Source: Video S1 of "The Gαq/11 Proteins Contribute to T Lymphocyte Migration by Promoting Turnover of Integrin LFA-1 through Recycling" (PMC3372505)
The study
The authors interfere with Gα proteins in human T cells, using dominant negative (DN) cDNA constructs or siRNA, and test what this does to movement and attachment on ICAM-1, the ligand of the integrin LFA-1.

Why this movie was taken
It is the control of a pair. It shows live HSB2 cells, a human CD3-negative T lymphoblast line from an acute lymphoblastic leukaemia, 24 h after transfection with control cDNA (vector pcDNA3.1). The companion movie shows cells given DN Gαq/Gα11 cDNAs. The cells are in a dish or slide chamber coated with ICAM-1, and the methods describe no added chemokine for this assay. Single greyscale panel, with no fluorescent marker; it looks like transmitted-light phase contrast, but the paper does not name the contrast mode. One frame every 15 s, 150 frames, so about 37 min; no clock or scale bar is printed. The paper lists 20× and 63× lenses without saying which was used here.

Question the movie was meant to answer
How do control-transfected T cells behave on ICAM-1, in shape, movement and attachment of their front and rear?

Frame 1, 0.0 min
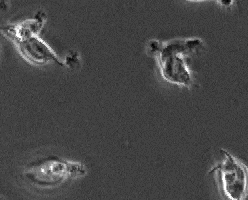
These HSB2 lymphoblasts are crawling-type T cells on a coat of ICAM-1, which they grip through the integrin LFA-1. In migrating T cells generally, actin polymerisation pushes out a thin front, newly engaged LFA-1 couples that front to the substrate, and myosin II contraction pulls the body forward while adhesions at the rear (the uropod) are released. Net movement therefore needs both attachment and timely detachment. The study asks how Gα proteins tune this balance; these vector-transfected cells, with no chemokine described, set the baseline for cells given DN Gαq/Gα11.

The cells are already attached and most are strongly shaped rather than round, so ICAM-1 contact alone appears sufficient for spreading and protrusion here. The upper-left cell sends a narrow spike toward a small dark patch that is probably material on the substrate, and other processes leave its knobbly, bright end, which could include part of a second, overlapping cell. Its neighbour across the field has a wide end with two dark lobes and a tapering body; the lobes could be protrusions or a bulky rear. The lower-left cell is spindle-shaped but pale and ringed by fringes, so its body may stand off the substrate beside a granular end. The lower-right cell bears slender processes that could be either probing protrusions or retraction tails. Several cells thus have competing ends, and one frame cannot say which leads.

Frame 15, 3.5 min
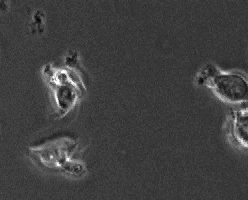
The two upper cells resolve their competing ends into one direction and crawl about a body length, so spontaneous polarity and timely rear release are both working on ICAM-1. In the upper-left group a rounded body leads, sending out and withdrawing thin spikes, while a bright, knobbly mass trails as a probable uropod and its long tail shortens by about 1.8 min. That mass also holds a ring-shaped body with its own fine flank spike from about 3.2 min, so a second cell may lie against the first. The right-hand cell draws its two dark lobes together and drags them behind, with a narrow spike ahead, so the lobes belong to its rear. Myosin II contraction and LFA-1 disengagement probably drive this retraction.

The dark patches the upper-left cell had touched stay put as it leaves, as substrate material would.

The lower-left cell stays tethered by its granular end. Its body remains pale and fringed, rounds up near 3.0 min, then takes a broader, pointed outline by 3.5 min. It can change shape, but has probably gained little grip in front and has not released that end.

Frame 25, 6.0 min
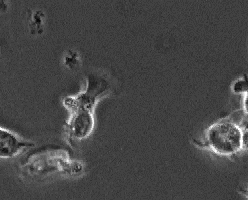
The upper-left group now builds a second front, so it works in two directions at once. The leading body still advances with the granular part following, but between 3.8 and 4.2 min the ring-shaped body beside that part enlarges across a tight waist, still bearing a fine flank spike. A thin, rounded lobe bulges beyond it at 4.8 min, and by 6.0 min this has opened into a broad, thin fan pointing away from the direction of travel. The separate spike and bright border suggest a second cell stuck to the first, although one cell switching ends would look similar. Cortical pressure may have pushed out the thin lobe before actin polymerisation spread it. The leading body's spike reaches the neighbouring cell around 5.5 min, then that end rounds; the other front had already begun, so contact did not start it.

The lower-left cell keeps reshaping its pale, fringed body while its granular end stays put, supporting failed release there. The upper-right cell leaves the field, its rear lobes drawn into a compact bulb. Two others, one spiky and one led by a narrow process, crawl in, so motility is common here.

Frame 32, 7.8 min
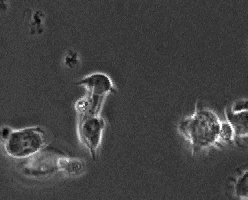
The central group does not complete a reversal, and its two ends now pull against each other. The new fan advances until about 6.5 min, then narrows and pulls back into a thick, dark cap with side spikes. Meanwhile the opposite body, rounded at 6.0 min, regrows a tapering spike and stays almost in place as the waist lengthens. Probably both ends grip ICAM-1 through LFA-1 and actomyosin tension stretches what lies between, whether that is the waist of one cell or the join between two adhering cells. The granular knob draws in against the waist, so it does not mark a clear rear.

The spiky right-hand cell keeps one direction: it spreads a broad, angular sheet by 7.0–7.2 min, the body moves into it by 7.5 min, and a small granular knob, probably its uropod, follows. Spikes left at the sheet's corners may be retraction fibres.

The left-hand cell replaces its narrow process with a rounder, broader front and meets its tethered neighbour, whose granular end still has not released.

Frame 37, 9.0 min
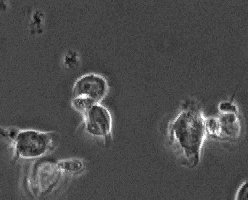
The central group's stretched state gives way asymmetrically: the spike-bearing body pulls in rapidly between 7.8 and 8.2 min while the far cap holds its position. Probably LFA-1 adhesions at the spiked end slipped, letting actomyosin tension recoil that half. Neither end wins outright. From 8.5 min a tight constriction separates two rounded bodies of similar size, with the granular knob in the crook; the cap fills out and loses its side spikes by 9.0 min, while the other body still bears a spike. Two bodies that each make their own protrusions fit two adhering cells better than one stretched cell, though one frame pair cannot settle it.

The right-hand cell loses its single direction, drawing out two opposed points, then spreading along that axis with a thin veil at its flank. The granular knob now sits between it and the neighbour re-entering the field, so its ownership is uncertain.

The left-hand cell crawls on past its tethered neighbour, trailing a thin tail. That neighbour swings its pale, fringed body around the still-anchored granular end, so the body is probably lifted from the substrate.

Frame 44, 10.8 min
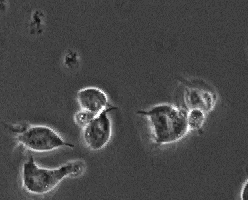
The tethered cell goes from loose to gripped, which supports my guess that its body had lifted. It stays pale and fringed until about 10.2 min, then within 30 s darkens, gains a sharp edge and spreads with a corner spike, probably as LFA-1 re-engages ICAM-1. Its granular end still holds, so the neck is drawn out between two anchored ends.

The right-hand cell regains one direction. It withdraws both opposed points by 9.5–10.0 min, sprouts spikes on the side away from its neighbour, and moves that way behind a broad edge. The granular knob follows, so it is more likely this cell's uropod. The neighbour also shifts after it, now pale and fringed, and may be towed.

The left-hand cell narrows its veil into a pointed front, creeps forward and shortens its tail by 10.8 min.

In the central pair a sharp bright border now separates the two bodies, and the lower one pushes its own spike along it from 10.2 min, which strengthens the reading of two adhering cells.

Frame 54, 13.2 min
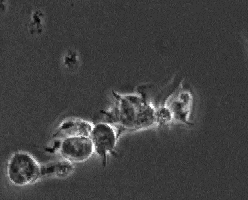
The crawling cells now converge into a chain. The left-hand cell's pointed front touches the central pair by 11.2–11.5 min, then becomes blunt as the body catches up and its tail shortens. The right-hand cell advances behind spiky veils and reaches the pair with thin processes around 12.8 min, its granular knob following. Homotypic LFA-1–ICAM-1 binding is known in other lymphoblasts and could hold them together, but chance collision could explain the meeting.

The towed neighbour keeps pace and regains sharp, dark points by 13.2 min, probably partial re-adhesion. In the central pair, the upper body turns pale and fringed from about 12.0 min, merges with the granular knob and shifts over the left-hand cell, forming a dark tip of its own by 13.2 min. The lower one stays dark and swaps its upper spike for new ones below. Such independent behaviour makes two cells most likely, with the granular knob belonging to the upper one.

The tethered cell's granular end, in place until about 11.2 min, now slides after the leading body with the neck still drawn out, so it behaves as a slowly releasing uropod rather than a fixed anchor.

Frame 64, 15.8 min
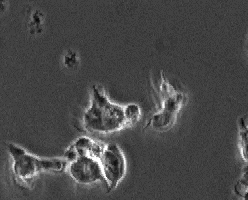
The right-hand cell completes a cycle of spreading, release and repolarisation, and the chain proves breakable. At 13.8 min it is so flat that its body almost merges with the background. By 14.5 min it has drawn into a sharp oval, one process still reaching toward the dark central cell. That link is gone by about 15.0 min, and a new tapered front has grown away from the cluster by 15.8 min. Cortical contraction with LFA-1 disengagement probably drives the rounding, and renewed actin polymerisation the new front. The knob stays joined to this cell while a gap opens to the neighbour, so it is its uropod and any towing has ended.

The dark central cell spreads a sheet between its two lower spikes by 14.0 min, then narrows into a lens but stays beside its partners. The pale upper cell stays draped over the left-hand cell with a dark tip ahead and a granular rear; cell–cell adhesion may hold all three together.

The left-most cell grows a pointed front away from the cluster, but its body first advances and then shifts back, and its rear stops sliding near 15.2 min: the drawn-out neck and rear still restrain it.

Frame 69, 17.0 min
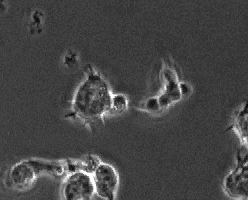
The chain pulls apart because its members now crawl in opposite directions, showing that the contacts formed at 13.2 min are reversible. The repolarised cell moves away behind its tapered front, with its uropod knob following. Side spikes appear from 16.2 min, and a thin veil spreads on its flank by 16.8 min. By 17.0 min the body has shortened into a compact wedge and the cluster-facing veil has drawn back to fine spikes, which may be retraction fibres on residual LFA-1 adhesions or remaining protrusions.

The clustered pair shifts the other way, staying in contact. The left member pushes out a spike on its far side by 16.0–16.2 min, while the pale upper cell and its granular rear flatten into a trailing band behind both. The pair's own uropods may be crowded into that band. The left-most cell withdraws its pointed front and rounds up, its neck still joined to the cluster: restraint outlasts protrusion.

The formerly towed neighbour stays largely in place but constricts into several dark lobes, with one thin process and a small dark knob on its outer side from about 16.2 min. Cortical contraction on weak adhesion, possibly blebbing, could explain the lobes. New cells enter from the side, one bearing spikes.

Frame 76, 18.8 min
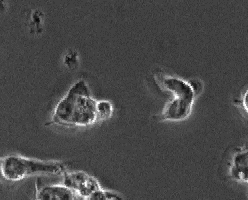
The repolarised cell turns and keeps crawling, swapping one front for another. Its tapered tip lengthens until about 18.2 min, then collapses to a thin, dark triangle by 18.8 min, while the body shifts toward a spiked corner behind a new sheet and the uropod knob follows. Competing actin-rich protrusions, with only some supported by firm LFA-1 adhesion, could explain this. A veil fills in between the cluster-facing spikes from 17.2 min, so that side could still protrude.

The once-towed neighbour recovers from its constricted state: its lobes merge into a smooth, bent body by 18.0 min and its long process pulls in, with the small dark knob kept at the outside of the bend. Such quick reversal favours transient contraction over fragmentation, though its net displacement is small.

In the cluster, the trailing band rounds up by 18.2–18.5 min into a dark body with a bright granular knob and follows the departing pair, so it is probably the third cell with its uropod rather than shed material. The left-most cell darkens, sharpens and advances; its neck stretches, with only a narrow contact to the cluster left, so release looks close but unfinished.

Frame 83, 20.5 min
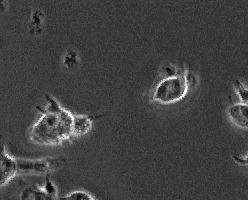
The repolarised cell completes its switch of front by dismantling the old one. Its dark triangle shrinks to thin strands by 19.2 min, while a veil spreads around the opposite corner spike by 19.5 min and the body flows into it, broad and flat by 20.5 min. Actin assembly there and contraction behind probably drive this. Persistent spikes at the former tip may be retraction fibres on residual LFA-1 adhesions, though renewed protrusion could contribute. The uropod knob follows, trailing a fine fibre.

The left-most cell's neck parts from the cluster between 19.2 and 20.0 min, as the cell and the pair move apart, although a dark spike from a cluster cell reaches back toward the neck from 20.0 min. Its rear slides forward only slightly and leaves fine fibres on the substrate, so substrate release remains slow even once the broad cell–cell contact is lost.

The once-towed cell first extends its upper arm into a dark tip, then between 19.5 and 20.0 min pulls back into a compact lens, with a small dark remainder of the arm still above it. Adhesion there probably failed to resist cortical contraction.

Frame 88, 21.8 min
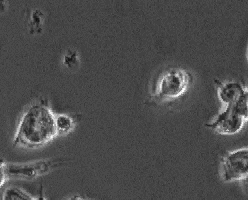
The repolarised cell commits further to its new direction, fusing two competing protrusions into one advancing edge. At 20.8 min a veil fills in between the spikes at its former tip while new spikes and a thin sheet appear on the opposite corner. By 21.2 min that sheet swells into a lobe, and by 21.8 min it narrows to a single pointed corner while the old tip has nearly gone. The uropod knob rounds up and follows, its fibre shortening, so rear release keeps pace with the front. The veil shows that the former tip could still protrude, so its spikes were not simply retraction fibres.

The once-towed cell draws in the last of its dark arm, rounds up and turns pale and fringed, probably losing LFA-1 grip.

The left-most cell leaves the field, and its neck now slides after it, leaving fine fibres behind. On the opposite side, incoming cells show that a leading spike can broaden into a sheet within about a minute.

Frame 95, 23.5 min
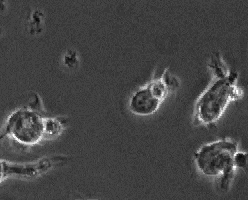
The once-towed cell recovers its grip and polarity, which shows that its rounding was a pause rather than loss of viability. It darkens and pushes out a tip by 22.0 min, followed by side spikes. By 23.0 min a smooth front lobe has formed beyond a waist and enlarges, while the old body shrinks to a granular knob trailing fine fibres. The small, dark outer knob that the cell has carried since about 16.2 min lies behind it, opposite the new front, so the rear marker outlasted the rounding and probably is its uropod. Probably LFA-1 re-engaged ICAM-1 at the tip, and contraction behind drove cytoplasm, perhaps with the nucleus, through the waist.

The upper incoming cell similarly consolidates from two lobes into one. It withdraws its lower spike by about 22.2 min, then the upper lobe empties between 22.5 and 23.0 min, leaving thin, dark processes and a granular knob at its side. Its lower neighbour advances, then rounds while keeping a stalk and a dark bulb.

The repolarised cell crawls on as it rounds, its uropod following and a spike now ahead. The left-most cell's rear barely moves, so its sliding has stalled again.

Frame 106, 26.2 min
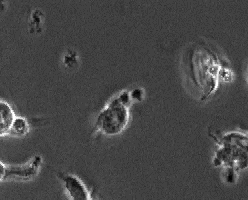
The upper incoming cell collapses several competing protrusions but does not establish a new front. It withdraws its old upper processes while sending spikes toward both neighbours at 24.0–24.5 min, then contracts into a compact half-moon by 25.0 min. From 25.8 to 26.2 min the body turns pale, with nested curved bands around its convex side, opposite the granular knob. The cell does not advance toward these bands, so they are probably optical fringing around a body that is lifting, not a spreading sheet. Contraction has probably outrun its grip, leaving one dark point at a corner as a possible retraction fibre.

The once-towed cell crawls steadily with spikes ahead. Its old granular body is drawn in to a dark, rounded bead, and the small outer knob trails behind that as a second bead, so the rear keeps its identity while the body flows forward.

The repolarised cell moves out of the field, its uropod leaving fine fibres behind. The left-most cell's rear slides again, its tip shortening into a dark knob, so its stall was temporary. The lower incoming cell, spiky near its neighbour at 24.5 min, then retreats and becomes lobed, its stalk persisting.

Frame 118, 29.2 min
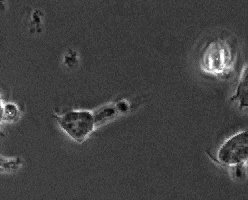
The once-towed cell now moves its front faster than its rear, so crawling becomes stretching. A spiked sheet broadens its leading end by 27.3 min and the body flows into it. By 28.8 min spikes also project from its flank, and by 29.2 min the body is a compact wedge drawing out a long tail. The two trailing beads slide forward only about half as far as the body, leaving fine fibres, so LFA-1 adhesions there probably release slowly. In T cells on ICAM-1, blocking the protease calpain likewise leaves the rear attached and stretches the cell (PMC2994845). The beads now look like thicker parts of one uropod.

The upper incoming cell narrows between end spikes, then rounds up strongly pale and fringed from 27.8 min, probably as contraction exceeds its grip.

The lower incoming cell smooths its lobes, turns briefly pale and swings across its stalk and back, while the dark bulb reappears in almost the same place, suggesting a persistent anchor. The left-most cell's rear keeps sliding and shortening.

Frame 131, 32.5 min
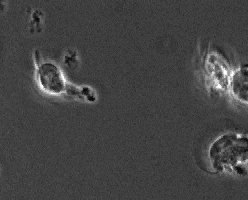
The once-towed cell turns sharply, and its rear now releases quickly enough to end the stretching. By 30.3 min it replaces its wedge-shaped front with several spikes on one flank; these give way to a single tapered process by 31.5–32.0 min, and the body follows it. The uropod creeps at first, trailing a fine fibre, then slides roughly twice as fast from about 31.0 min as the fibre draws into a blunt, beaded tip and the tail shortens. Loss of the last LFA-1 anchorage under myosin II tension probably explains this acceleration. The beads change arrangement, which suits thickenings of one uropod.

The upper incoming cell briefly darkens and sharpens, with spikes, at 31.0 min, then turns pale and fringed again while touching a neighbour, so its regained grip is not sustained. The lower cell extends and withdraws a long process without leaving its persistent stalks, so it protrudes without net escape. The repolarised and left-most cells' rears both slide out of the field, showing that their anchorage was only delaying release.

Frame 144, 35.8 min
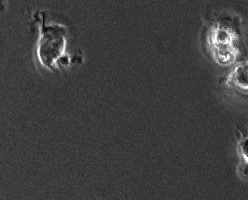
The once-towed cell completes a cycle of front advance and rear retraction, so its earlier stretching was a delay, not a block, in detachment. Its beaded uropod slides forward faster than the body until about 34.8 min, taking up nearly all the tail and gathering into one compact bead beside the cell. LFA-1 release under myosin II tension is the likely cause. As the cell squeezes past a dark patch of substrate material, the patch shifts slightly and ends up next to this bead, so the two are easily confused. A broad, thin edge and a straight spike form ahead by 35.2–35.8 min. The spike touches other material left on the substrate, perhaps by chance. Fine rear spikes could be retraction fibres.

The upper incoming cell protrudes away from its neighbour while its body stays pale. A smooth, bleb-like lobe at 33.5 min gives way to a larger, spiky one by 34.8 min, then flattens as the body follows, and a gap opens by 35.8 min. Probably pressure-driven bulging preceded actin-based spreading, with only the front gripping firmly.

The lower cell withdraws almost out of the field while its dark bulb holds its place until about 35.5 min, then begins to follow: rear release there is long delayed.

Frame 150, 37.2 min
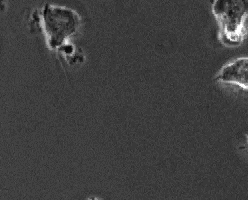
The once-towed cell completes one more crawling step by shifting its contents into the front. A waist appears by 36.2 min between a broad front lobe and a round rear one. The front then widens while the rear empties, leaving a wedge by 37.2 min. Contraction behind an LFA-1-anchored sheet probably drives this flow. The compact uropod bead moves forward with the rear, so release keeps pace in this step, and fine fibres lengthen behind. The dark patch left close to the bead is substrate material, not a second bead that failed to release. The front spike passes the other substrate patch without dragging it.

The upper incoming cell regains grip: a dark side process broadens into a flat front by 36.5 min, and its pale, round rear follows. Its neighbour also sharpens, forming a pointed tip.

The lower cell's bulb slides out of view by about 36.2 min, so even that long-held anchor releases.

Throughout, these control cells polarise, crawl and turn on ICAM-1, with rear release often delayed but rarely blocked.

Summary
HSB2 cells crawl by coupling protrusion, contraction and rear release, probably through actin assembly, myosin II tension and LFA-1 turnover on ICAM-1; none of these is labelled here. The cells start attached and shaped (0 min), and two groups polarise and move about a body length by 3.5 min. The central group, most likely two adhering cells, stretches as its ends pull apart and then recoils (6.0–9.0 min). Crawlers meet in a chain at 13.2 min and separate by 17.0 min. Polarity is unstable: the repolarised cell swaps fronts from 18.8 to 21.8 min, its granular uropod following. The once-towed cell rounds at 21.8 min, regains polarity by 23.5 min with its old rear knob still behind, stretches by 29.2 min, then turns and retracts its tail by 34.8 min. Other cells turn pale and fringed, probably loosening, and some recover.

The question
The movie answers this partly. Control cells change shape within minutes, make spikes, sheets and lobes, and crawl and turn without described chemokine (0–3.5, 18.8–23.5, 29.2–37.2 min). Fronts usually form, advance and retract, so front attachment is dynamic. Rears generally follow, sometimes after long delays: the left-most cell's neck stays drawn out to 26.2 min, yet slides out by 32.5 min; the once-towed cell's tail shortens after stretching; and the lower cell's bulb, held for minutes, leaves by 36.2 min. Rear release is therefore slow at times but rarely blocked. In the companion movie of cells given DN Gαq/Gα11, two rears with splayed fibres hold their place for the whole recording while their pale bodies sway, so a rear that eventually lets go looks like the control feature. Attachment is inferred from shape and movement, since neither adhesions nor LFA-1 is visible. Few cells, exits from the field and no scale limit quantification.

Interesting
First, cells alternate between dark, sharp-edged and pale, fringed states (10.2–10.8, 21.8–23.5, 27.8–36.5 min). This could be reversible loss and recovery of grip. I am moderately confident, because focus or optical fringing could contribute. Interference reflection microscopy with an active-LFA-1 reporter would test it.

Second, rear sliding is uneven: the once-towed cell's tail creeps, then moves about twice as fast from 31.0 min. The last adhesions may fail together under tension. Known T cell work offers a second route: calpain 2 helps release rear LFA-1 adhesions, including in HSB2 cells, and blocking calpain stretches the rear until tension breaks the links (PMC2994845). I am fairly sure of the acceleration, less of its cause. Imaging LFA-1 and myosin II at the uropod, with traction force measurement and mild myosin or calpain inhibition, would separate tension from adhesion loss.

Third, a rounded lobe sometimes precedes a spreading front (4.8–6.0 and 33.5–34.8 min), suggesting that pressure-driven bulging can seed actin-based protrusion. My confidence is low: there are two cases, and in the first the body already bore a spike and probably belonged to one of two touching cells. Dual membrane and F-actin imaging would show whether membrane detaches from cortex before actin fills the lobe.

